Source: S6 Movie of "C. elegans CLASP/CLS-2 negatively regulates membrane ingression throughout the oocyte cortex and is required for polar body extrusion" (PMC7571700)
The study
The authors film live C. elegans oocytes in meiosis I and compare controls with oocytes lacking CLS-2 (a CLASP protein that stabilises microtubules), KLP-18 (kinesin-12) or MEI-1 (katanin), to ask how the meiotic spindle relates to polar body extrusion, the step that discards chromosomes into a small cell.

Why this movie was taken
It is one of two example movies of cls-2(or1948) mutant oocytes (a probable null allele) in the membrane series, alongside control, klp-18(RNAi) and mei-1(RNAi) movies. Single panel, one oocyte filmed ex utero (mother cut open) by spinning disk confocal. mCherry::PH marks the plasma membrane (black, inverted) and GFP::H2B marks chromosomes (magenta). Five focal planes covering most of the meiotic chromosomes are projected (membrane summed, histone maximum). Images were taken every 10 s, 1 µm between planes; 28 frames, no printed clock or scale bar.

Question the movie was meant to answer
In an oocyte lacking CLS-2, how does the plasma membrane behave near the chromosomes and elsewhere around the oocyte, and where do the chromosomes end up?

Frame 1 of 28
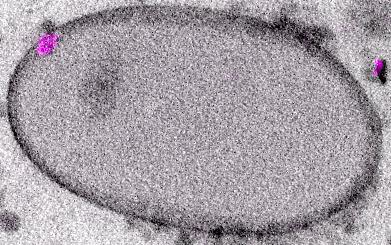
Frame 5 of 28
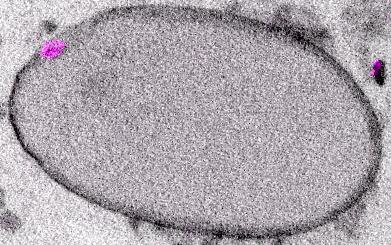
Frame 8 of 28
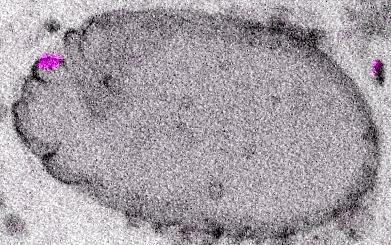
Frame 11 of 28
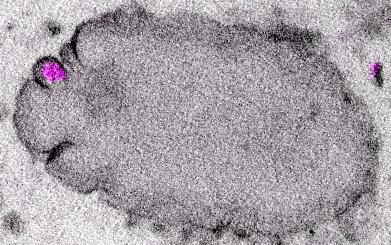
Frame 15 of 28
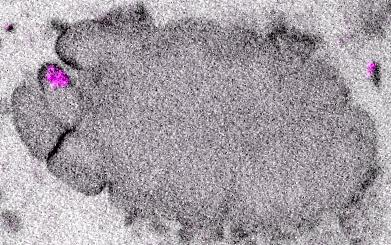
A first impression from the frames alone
Short-lived PH-marked rings at furrow onset may be cortical granules fusing with the plasma membrane. Small round PH-marked rings and dots appear abruptly as furrowing becomes general, are clearest as hollow rings in frame 9 (some touching the upper and lower edges, some apparently mid-cell), and are sparse by frame 11. The notes read them as end-on infoldings or vesicles. Established knowledge: C. elegans oocytes release cortical granules around anaphase I, and a plasma-membrane probe could flow into a granule membrane once it fuses. Inference: similar size, round shape and one brief burst suit exocytosis better than furrows, which lengthen and persist. If so, the rings give an internal anaphase marker at about 70-90 s, well before the chromosomes visibly loosen (about 170 s), and show that a cell-cycle output is still running without a normal spindle. Weakness: a small focus shift near frame 8 could have brought surface structures into view.

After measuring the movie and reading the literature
Brief membrane rings look like cortical granule release
As a worm egg lacking CLS-2 starts to furrow, a few small hollow rings and cups flash up in its surface membrane for 10-20 seconds each; they resemble stored cortical granules fusing with the surface, a normal event at this stage, but no granule marker was imaged, and similar cups can be seen unremarked in the paper's outlines of normal eggs.

The deciding test, a granule marker or a block of granule release, cannot be run on these movies. What follows is a sighting with an inferred cause.

Seen. As furrowing spreads over this cls-2 oocyte, PH-marked rings flash up away from the chromosomes. Two interior rings could be followed: one hollow in frame 8 and a dot in 9, the other hollow in 9 and a dot in 10, each gone a frame later. Their filter scores (6.4, 7.8, then 9.7 as a dot) exceed the maximum in contrast-inverted images (5.4), while frames 1-7 give at most 4.8. Two cups on the outline in frame 9 have dark rims and pale centres absent 10 s before and after; a third is by eye only. The fainter rings are no more numerous than noise peaks.

Artefact check. The projected planes change at frame 8, so the abrupt mid-cell onset may be partly artificial. The cups nevertheless come and go within one plane set, and a ring is visible by eye at frame 6.

Repeats. Similar brief objects are seen by eye in 3 of 5 further movies (second cls-2, one mei-1, one klp-18), but weakly by measurement. The two control movies show none, in planes that miss the surface. However, the paper's own single-plane outlines show small round cups of similar size, 2-3 um, in about 5 of 15 controls and 3-4 of 9 klp-18 oocytes. These are untimed and judged by eye, but they suggest an ordinary event, not one caused by loss of CLS-2.

Inferred. C. elegans oocytes release cortical granules in anaphase I, mostly within two minutes. PH spreading into a fused granule would give rings face-on and cups side-on, which then flatten. I put this at about 70%. Endocytic vesicles, known to follow release, could explain the free rings that shrink to dots. Folds are a further rival: one mei-1 oocyte shows a round arc that grows into a furrow. The 10 s interval, the few objects and sizes above a typical granule all count against certainty.

Meaning. At most, granule release appears to go ahead near furrow onset in cls-2 oocytes (one clear, one weaker). This is expected if the anaphase programme runs without a normal spindle. Use as an anaphase clock is untested, because anaphase onset cannot be dated in these oocytes and chromosome loosening is not a measure of it. The paper draws such profiles without naming them. Nearest work opened, PMC10760073, reports release with granule cargo in normal spindles; only the cls-2 sighting remains as new.

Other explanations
1. Endocytic vesicles or macropinosomes (about 15%). For: surface proteins are internalised just after granule release; a free ring shrinking to a dot would look the same. Against: cups joined to the outline that vanish without leaving a vesicle inside.
2. Small folds or nascent furrows seen end-on (about 10%). For: same time as furrowing; tracing could also turn a fold into a round outline. S6 Fig (mei-1, one-furrow row, 40-110 s) shows a round in-plane arc that persists and grows into a furrow, so some round profiles are furrows. Against, for the measured ones: they last one or two frames, while furrows here persist for many.
3. Focus or plane choice alone (about 5%). For: real switch at frame 8. Against: ring at frame 6; cups in frame 9 but not 8 or 10 in one plane set.
4. Noise: excluded for the two named rings (7.8, 9.7 and 6.4 vs 5.4), not for the faint ones.

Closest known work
Nearest: PMC10760073 (passages opened): CPG-2 granules released in anaphase I, majority by 120 s, dependent on securin/separase; same stage and tempo, different markers, not cls-2.
PMC5603424, WormBook eggshell (passages opened): CAV-1 vesicles fuse with the plasma membrane in anaphase I in a wave, then are endocytosed; no PH view.
PMC13245919 (passages opened): release in mid anaphase I; tubulin depletion leaves vesicles trapped; notes CLS-2 on linear elements and its effect on cortical microtubules; no granule release in cls-2 in the passages read.
PMC10569601 (passages opened): cls-2 furrowing follow-up; searched terms gave no granule result.
PMC7520124 (passages opened): endogenous CAV-1::GFP is not significantly on granules in anaphase I.
Bembenek 2007 (PMC5507579) could not be opened.
Left as new: only that PH-marked profiles consistent with granule fusion are visible in cls-2 oocytes (1 clear, 1 weaker).

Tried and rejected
First detector failed on masks; the mask-based rerun was swamped by edge and debris (klp-18 frames 2-6 gave 4-14 hits without visible rings), so its counts were dropped. Counting weak peaks failed to separate real from inverted images. Pale cup centres could not be tied to extracellular level. "Rings absent in controls" was rejected: untestable in S3/S4 interiors and contradicted at the edge by S11 outlines. The idea of enlarged granules specific to cls-2 was dropped for the same reason. The S5 streak was used only as a plane marker.

